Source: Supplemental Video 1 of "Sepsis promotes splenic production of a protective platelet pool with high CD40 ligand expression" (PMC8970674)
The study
The authors use intraperitoneal injection of cecal slurry (gut contents) to model sepsis in mice, and ask whether acute inflammation affects where megakaryocytes (MKs) reside and where platelets are made.

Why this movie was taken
It is part of the basic comparison of control and septic spleens. The spleen of living, anaesthetised Pf4-Cre x mTmG mice is imaged by two-photon intravital microscopy through a suction-stabilised window, 5 days after saline or a nonlethal dose of cecal slurry. Green (GFP) marks megakaryocytes and platelets; red (tdTomato) marks other cells. Title cards introduce the footage; the opening card announces the saline control, and the closing view places saline control (left) beside cecal slurry (right). White arrows are the authors' labels for platelet-producing megakaryocytes. Scale bar 50 µm. Each panel has its own h:min:s clock, and the two differ (about 34 min left and 29 min right in the last frame). A Gaussian filter was applied.

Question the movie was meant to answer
What do megakaryocytes in the spleen look like and do over time, and does this differ between saline- and cecal slurry-injected mice?

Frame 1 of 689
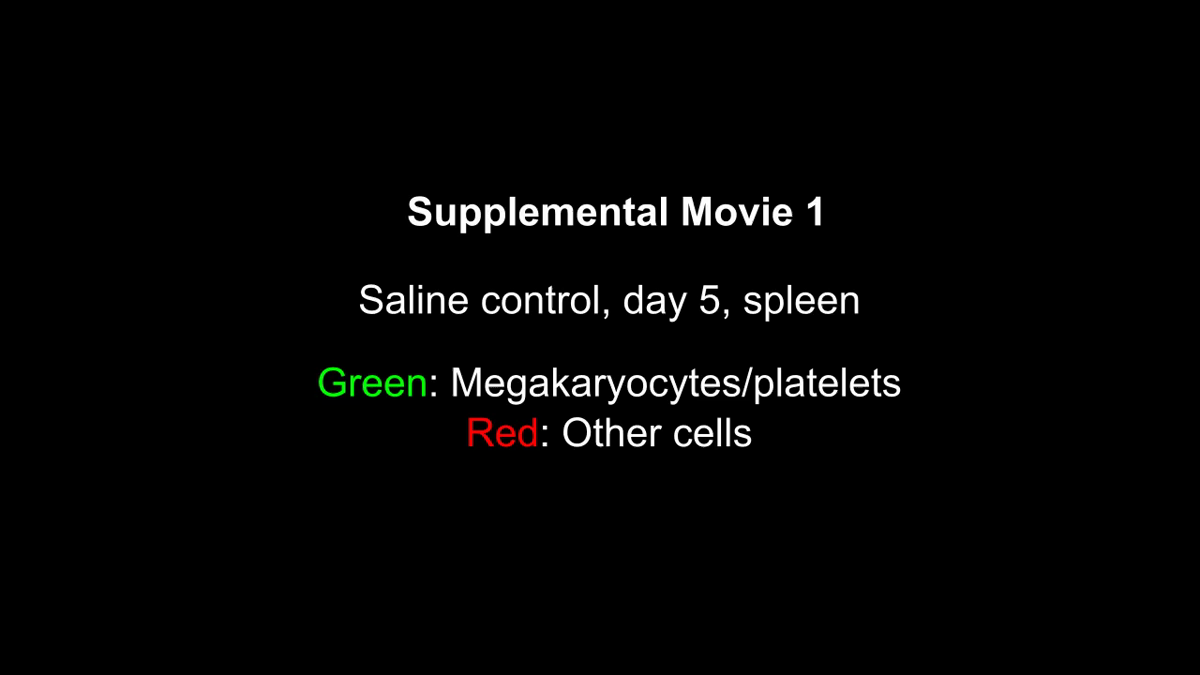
The mouse spleen filters blood through its red pulp, a meshwork of macrophages, stroma and venous sinuses, and unlike the adult human spleen it normally also keeps some blood production going, including a resident population of megakaryocytes. These very large polyploid cells are known, mostly from bone marrow work, to push microtubule-driven proplatelets into vessels, where flow helps break them into platelets. The spleen also holds a pool of circulating platelets, so small labelled bodies there need not have been made on site.

In these mice, Pf4-driven Cre switches the membrane reporter from tdTomato to GFP. Megakaryocytes carry GFP and pass it to their platelets, while most other cells keep tdTomato and outline the surrounding tissue. Pf4-Cre can also recombine in some other leukocytes, so size and shape matter when identifying a megakaryocyte.

The experiment asks whether, five days after a nonlethal septic insult, splenic megakaryocytes differ in number, form or platelet release. Inflammatory cytokines and platelet consumption could plausibly drive such a change.

No tissue is visible yet: the card only announces the day 5 saline control spleen. This animal will supply the uninfected baseline, and its megakaryocytes' abundance and activity cannot yet be judged.

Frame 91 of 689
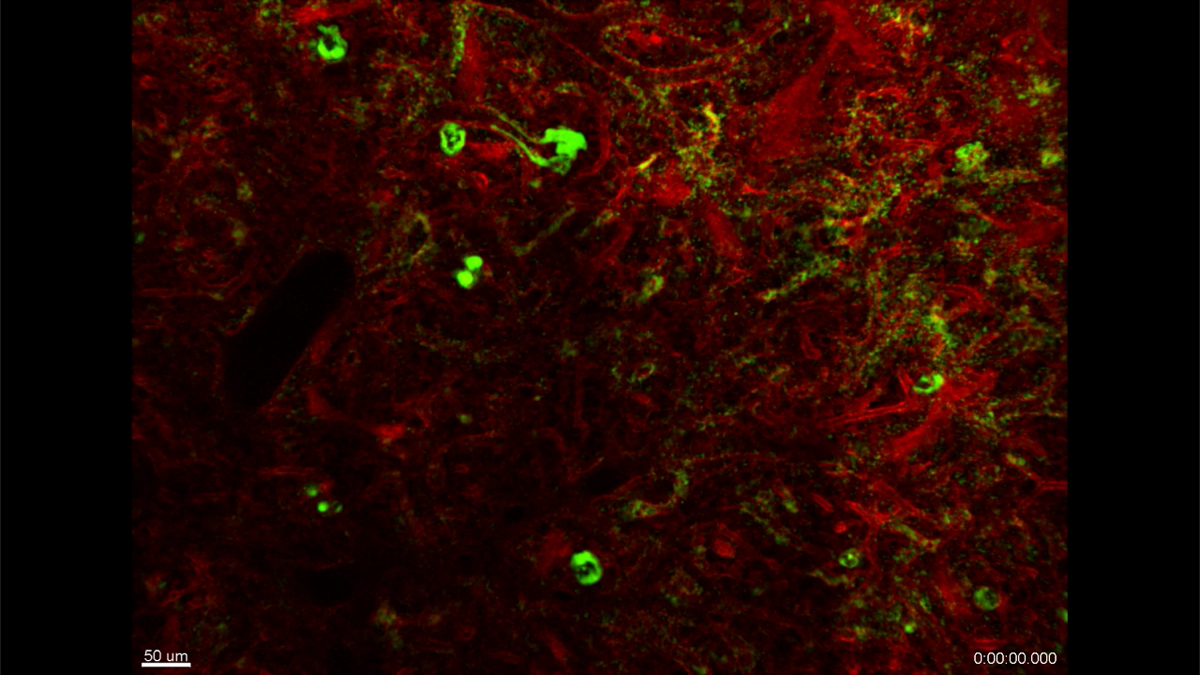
The saline control spleen holds a sparse resident population of megakaryocytes: five large, strongly GFP-positive cells, about 25-45 µm across, are scattered through tdTomato-outlined tissue. Several are bright around a dark centre, which fits membrane GFP in the surface and internal demarcation membranes (the reserve for building platelets) surrounding an unlabelled polyploid nucleus. Smaller bright bodies, including a touching pair, could be small megakaryocytes, fragments or other Pf4-Cre-recombined cells.

One large cell has two thin, roughly parallel extensions reaching about 60 µm from its body. They are probably proplatelets, perhaps lying along a vessel, so some platelet production may occur without infection; only elongation or shedding over time would confirm it.

Fine GFP specks crowd parts of the tissue, consistent with platelets pooled in red pulp, while their scarcity elsewhere may reflect tissue compartments or imaging depth. The clock reads zero, so this is the baseline state, with no behaviour to judge yet.

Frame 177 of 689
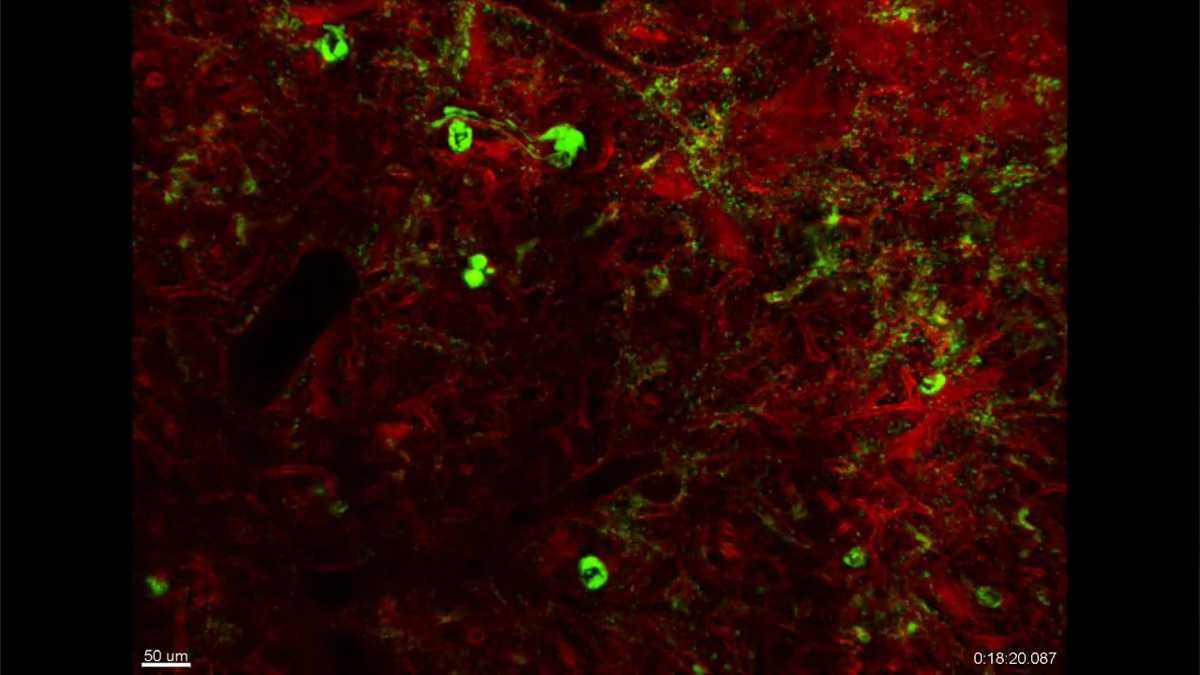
One control megakaryocyte is actively extending proplatelets while its cell body stays anchored. Its paired processes lengthen along a common path, reach the neighbouring megakaryocyte at about 5 minutes and pass it, gaining roughly 60 µm in the first 6-7 minutes (nearly 10 µm per minute) and only about 10 µm more by 18. From about 11 minutes, GFP-rich membrane that was thick near the body collects distally, leaving thin strands behind. So reach comes first and loading follows, which strengthens the proplatelet reading. Flow probably helps pull a process lying in a vessel, with microtubule sliding as another drive, though neither is visible here. No fragment clearly detaches.

The other large megakaryocytes stay in place with only modest changes in outline, so most of this resident population is not visibly making platelets. Platelet-sized GFP specks redistribute through persistent tracts, as expected for a pool exchanging with slow red pulp blood. Some small GFP bodies fade while another appears at the field's edge, which could be cell movement or slight focal drift. Uninfected spleen therefore appears capable of proplatelet extension, but in few cells.

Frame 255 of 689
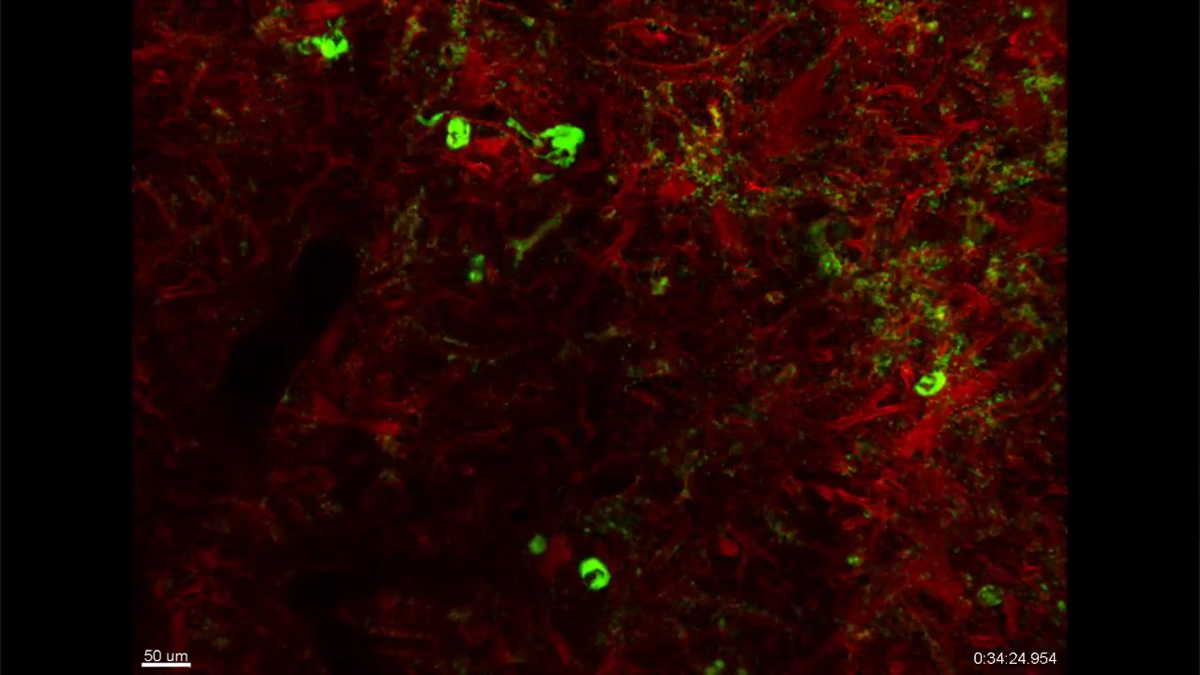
The control megakaryocyte's proplatelet probably releases part of its load, the strongest sign of platelet production in this spleen so far. GFP-rich membrane keeps gathering beyond and above the neighbouring megakaryocyte until about 22 minutes, while one connecting strand fades and the other thins to a faint tail by about 29. The outermost segment then separates from the one behind it. At 32-33 minutes, within about a minute, one distal segment disappears and a curled piece is left slightly farther out, beyond the neighbour; distal GFP falls by more than half. The parent and neighbouring cell keep steady signal and position, so a focus shift alone does not explain the loss. Flow probably carries the segment off, but it is not followed downstream. The curled piece stays put, so something may still hold it, and the parent keeps a shortened, thick process.

Some depth shift does occur: the paired small bodies dim in place, a small body emerges beside the lower megakaryocyte and the stroma changes. The uppermost megakaryocyte becomes more irregular, while the other large cells stay anchored. Visible proplatelet activity remains confined to few control megakaryocytes.

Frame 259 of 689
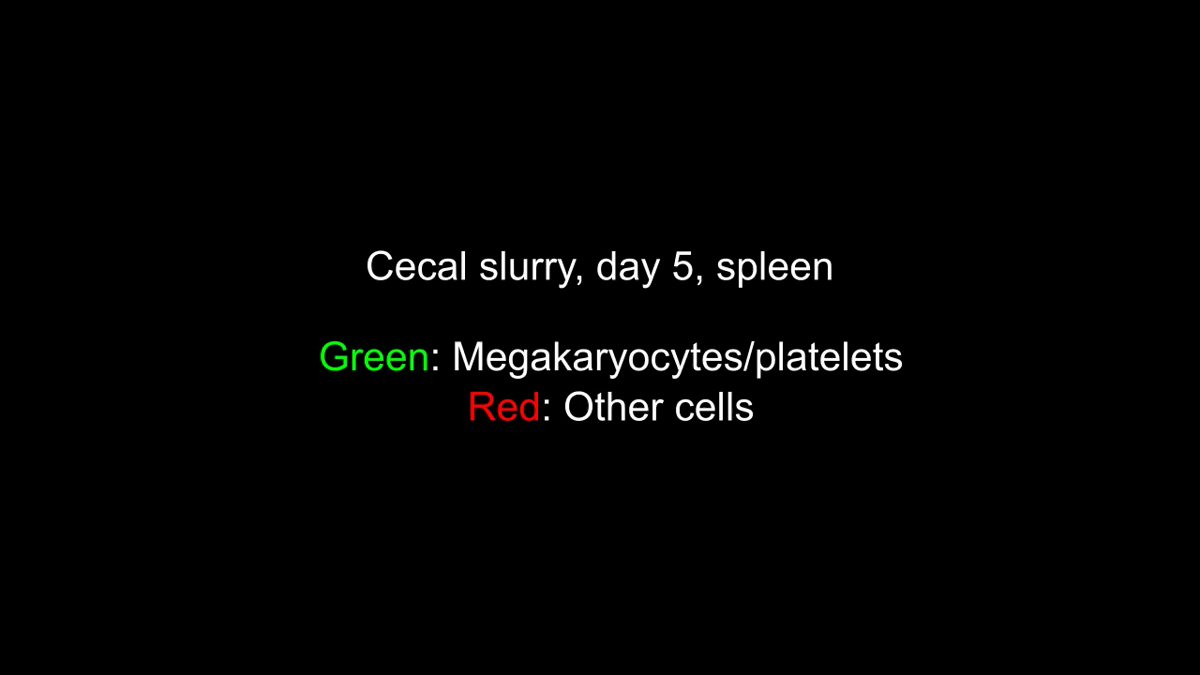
The control spleen shows no further change before its recording ends at about 34 minutes, and the card introduces a different mouse, five days after cecal slurry. Nothing about the septic spleen can be judged yet.

Five days is long enough for a tissue response to outlast the first cytokine surge. In other inflammation models, stem and progenitor cells leave the marrow or expand in the spleen, where stroma supplies factors such as SCF and CXCL12, while platelet consumption and IL-6-driven thrombopoietin push the megakaryocyte lineage. If that happens here, splenic megakaryocytes could become more numerous, and more of them might extend proplatelets.

These outcomes are separable: more cells would suggest recruitment or local differentiation, whereas a larger extending fraction would suggest altered maturation or release. More GFP specks alone could simply mean platelet pooling. The control comparison is a handful of scattered cells, with one clearly extending processes.

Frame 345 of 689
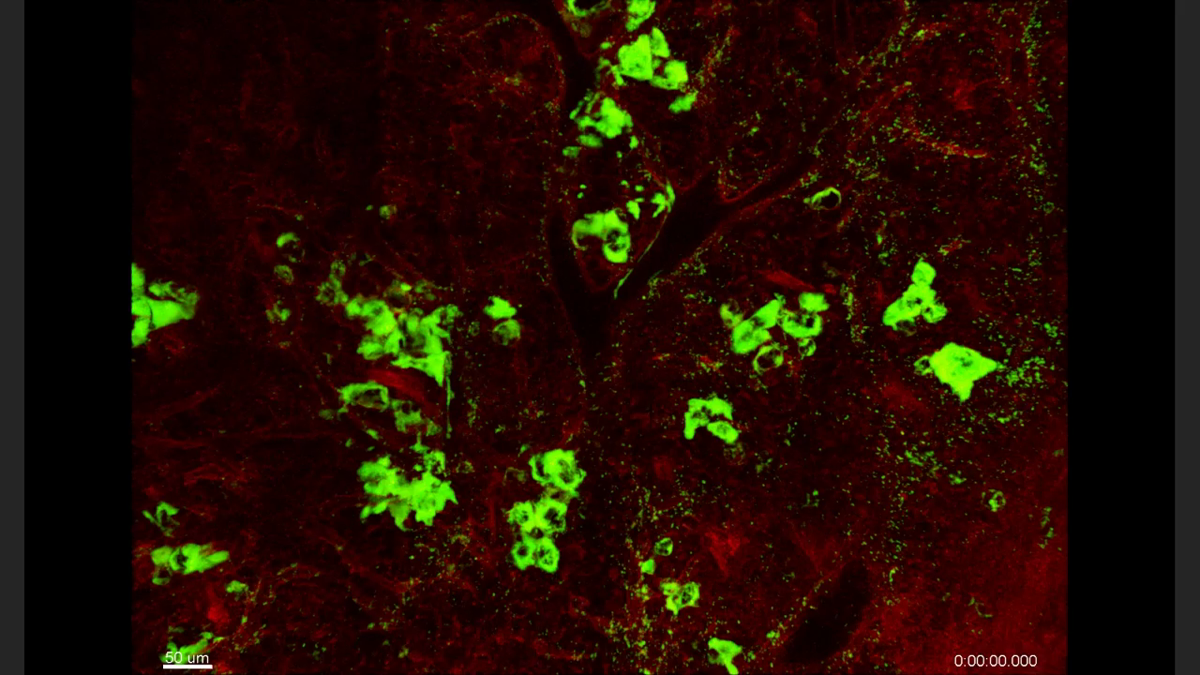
The septic spleen holds far more megakaryocytes than the control field: dozens of GFP-positive bodies, covering roughly nine times the area, many packed into touching groups rather than scattered singly. This fits expansion of the splenic megakaryocyte lineage, although this is one field from one mouse. Because polyploidising megakaryocytes do not normally multiply, the clusters probably arose either from progenitors dividing locally before they matured or from cells settling in a shared niche; a still view cannot separate these.

Many clustered cells are about 25-35 µm across, with GFP around a dark centre. That overlaps the rounder control cells, so size gives no clear sign that they are younger. Other groups have ragged, lobed edges. One bears a thin strand about 80 µm long, probably a proplatelet. Another strand runs about 100 µm from a GFP-positive mass along the wall of a dark branching channel and thickens near the fork. The channel looks like a vessel lumen, so this is a good candidate for a proplatelet lying in blood. Platelet-sized specks are plentiful but patchy, so pooling remains possible. The clock reads zero, so extension and release are still untested.

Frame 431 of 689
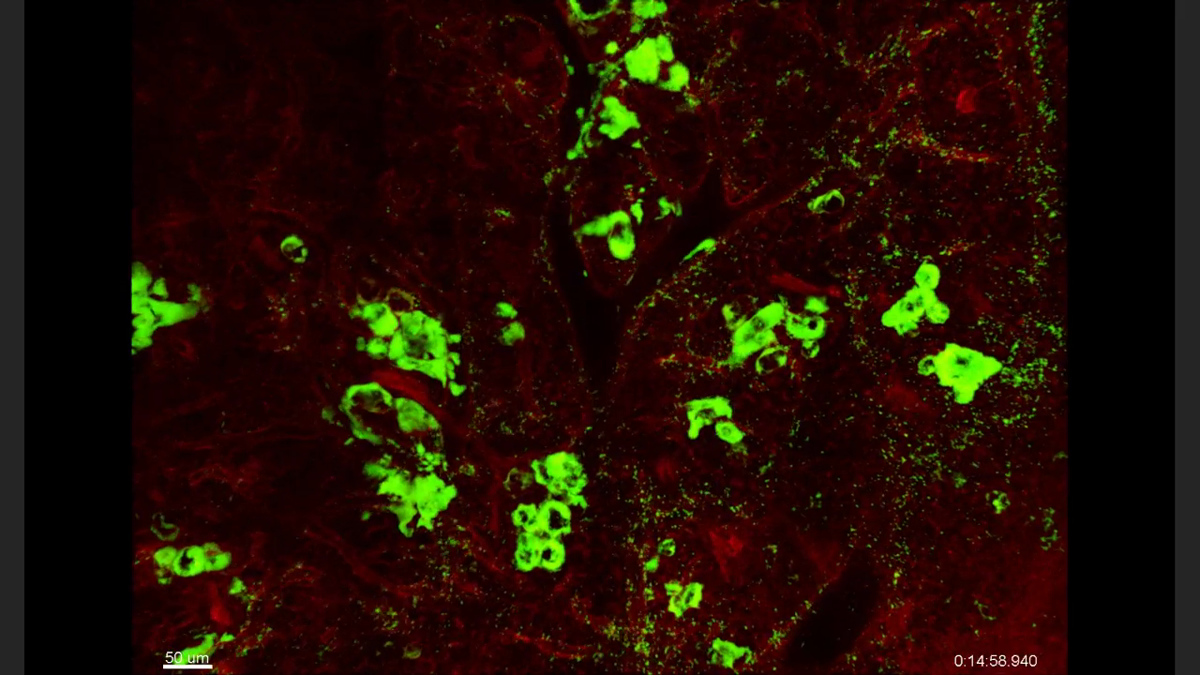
One septic-spleen megakaryocyte is probably shedding into the vessel-like channel, while others remodel their processes with anchored bodies. The 100 µm wall strand breaks by about 3 minutes, leaving a thick 30 µm piece near the fork. It stays there until about 12 minutes, stretches to roughly 60 µm into the main channel at 13 and is gone by the next scan. The GFP-positive mass where the strand began halves between about 9 and 13 minutes while the cell beside it barely changes, so membrane is probably leaving with flow toward the main channel. Another piece appears on the opposite wall at about 10 minutes, from an unknown source.

The long strand on the large cluster keeps its reach for about 4 minutes, then draws back some 40 µm by 12 and thickens into a row of rounded knobs. Retraction fits best, although the distal tip may also be lost; in marrow, protrusions extend and retract over 20 minutes [PMC6211653]. The cell below sends out two thin strands at 9-12 minutes, which give way to a curved arm.

Some cells sharpen into rings, so slight depth drift contributes. The compact clusters persist without visible division.

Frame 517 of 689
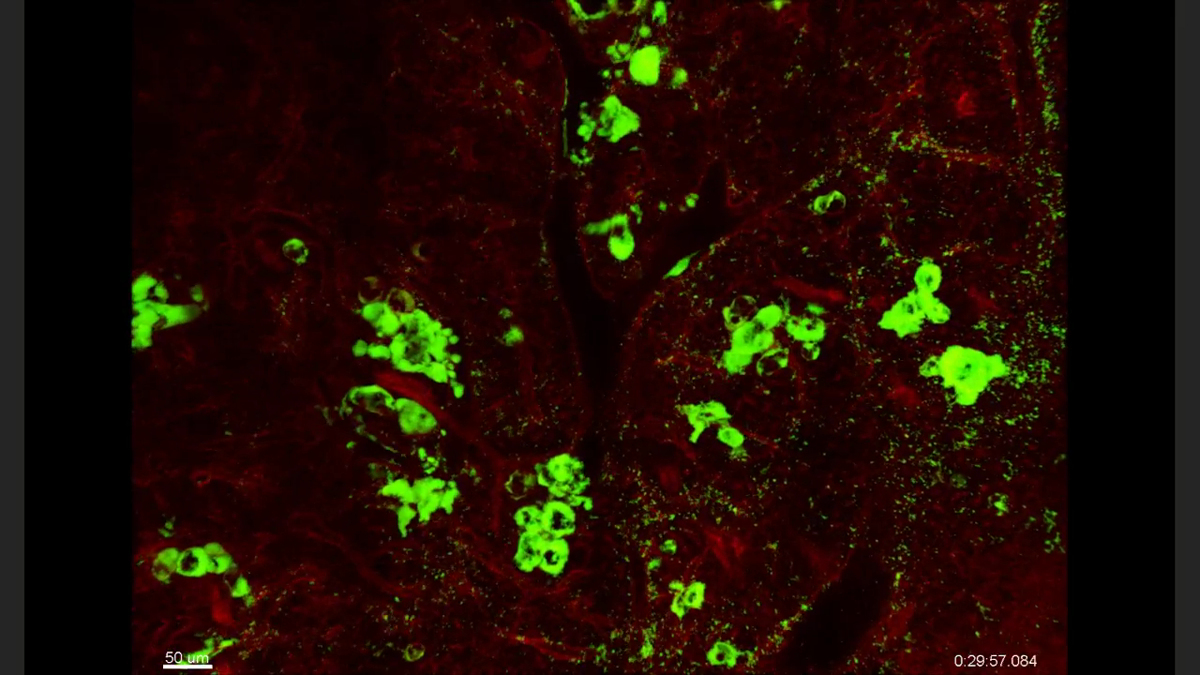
The septic spleen's probable release site at the channel's fork fires again, while most megakaryocyte bodies stay anchored. At about 16 minutes a strand some 65 µm long trails from the same part of the wall into the main channel; by the next scan only a 20 µm piece remains. A further piece reaches about 45 µm at 21 minutes and is gone by about 26. The GFP-positive mass upstream shrinks to about a fifth of its 15-minute area, as expected if it supplies them, though the cell beside it also loses about a quarter, so depth drift contributes. Along the main channel wall, beads and a 40-50 µm thread show at about 21 minutes and the thread is soon gone. In the last minute a strand roughly 80 µm long lies on the facing wall. These look like proplatelets or fragments that tether briefly and then let go.

The piece on the side branch instead persists, moving some 25 µm toward the fork, withdrawing and advancing again. A tethered fragment or a crawling Pf4-Cre-recombined leukocyte could do this; free transport in blood could not.

The large left cluster keeps its stub and knobs, the arm below it thins and breaks into beads, and the lowest group becomes smaller and more broken up. Other clusters persist without visible division.

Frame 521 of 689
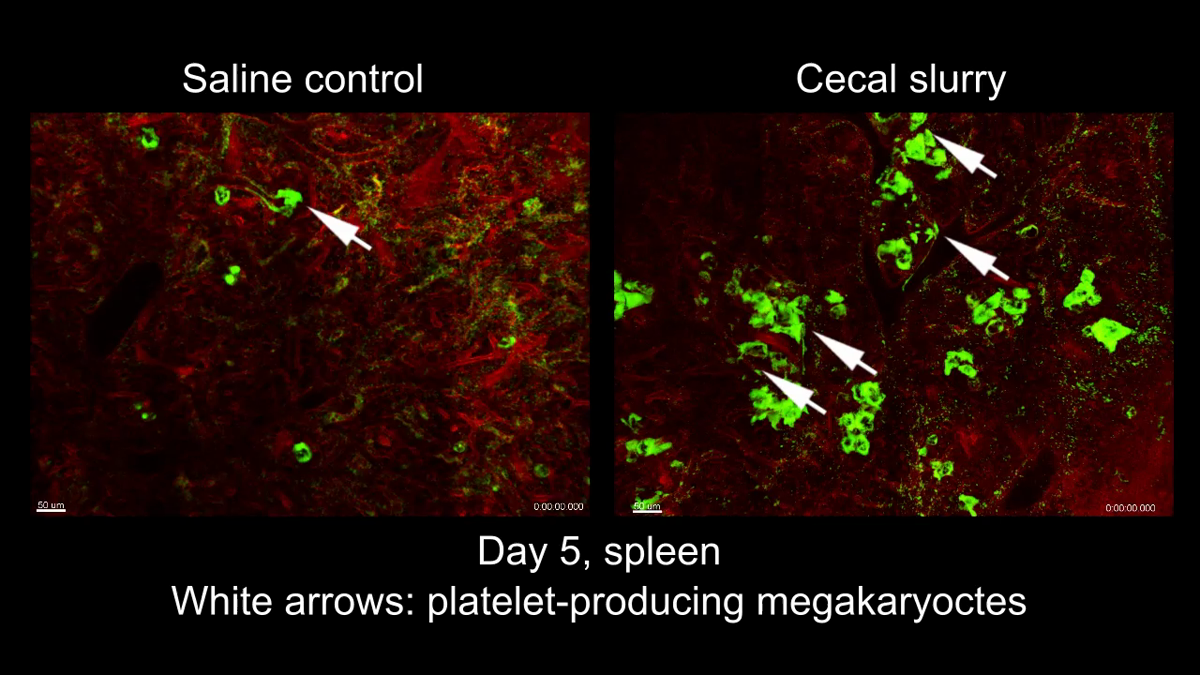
At matched scale, the septic spleen's main difference is the size of its megakaryocyte population: dozens of GFP-positive cells, mostly in touching clusters, against about half a dozen scattered singly in the control. Both recordings restart at zero, so this is a comparison and not new behaviour.

The authors mark one platelet-producing megakaryocyte in the control, the cell with paired processes, and four sites in the septic field. These include the large cluster with the long strand and the pieces and strand lining the vessel-like channel, so they too read these as platelet production, though that long strand later shortened. Since total cells rise at least as steeply as marked sites, expansion of the lineage could explain the extra production without each cell being more active.

Platelet-sized specks are not clearly denser than in the control's crowded tracts, so local output cannot be read from them; pooling, clearance and imaging depth also matter.

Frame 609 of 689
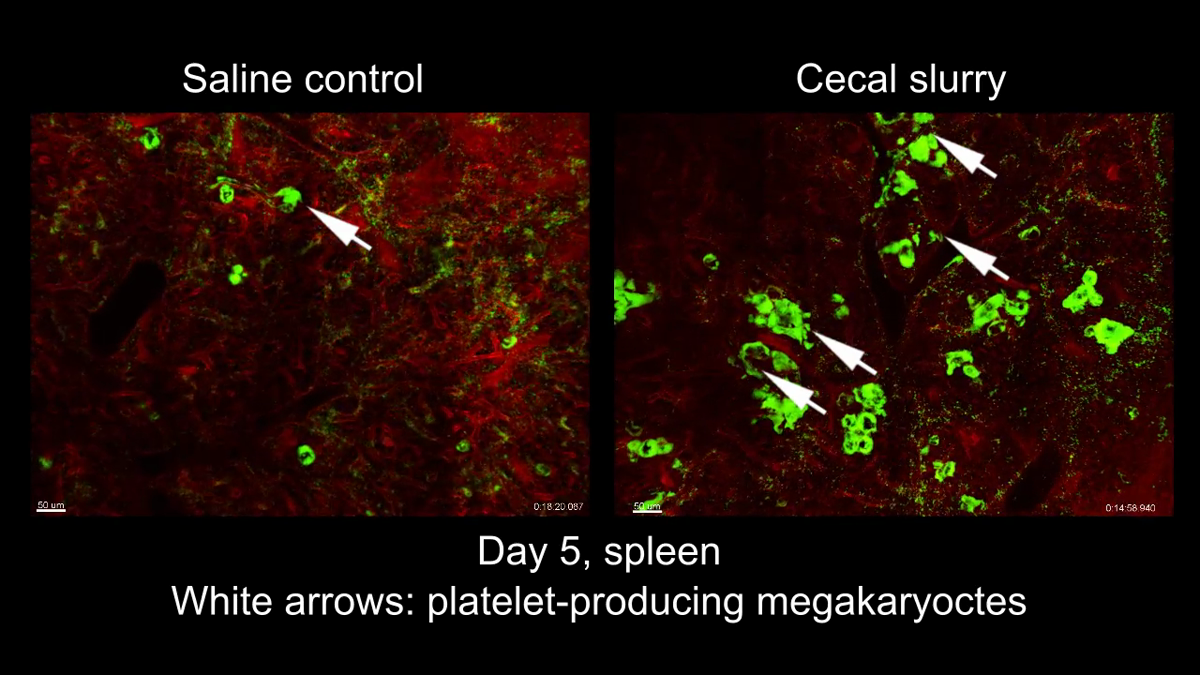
The two spleens replay the recordings already described, so these are the same cells and not an independent repeat. Side by side, both show processes in motion, but in different phases. The control megakaryocyte's proplatelet gains most of its reach in the first 6-7 minutes, passing its neighbour. GFP-rich membrane then thickens at the far end through 18 minutes while the shafts thin, which suggests elongation followed by distal loading, perhaps of swellings that would become platelets.

In the septic spleen, the marked channel-wall mass loses its strand and then the thick piece left near the fork, which stretches into the lumen at 13 minutes and vanishes: the best case for shedding in this interval. The marked cluster strand instead shortens to a stub with knobs, and the marked cell below it extends thin strands and then curves an arm toward a more closed ring. A nearby small ring-shaped cell sharpens while a body beside it fades, so some depth drift accompanies these changes. Most clusters hold position without visible division, so the robust contrast remains megakaryocyte abundance, not faster production per cell.

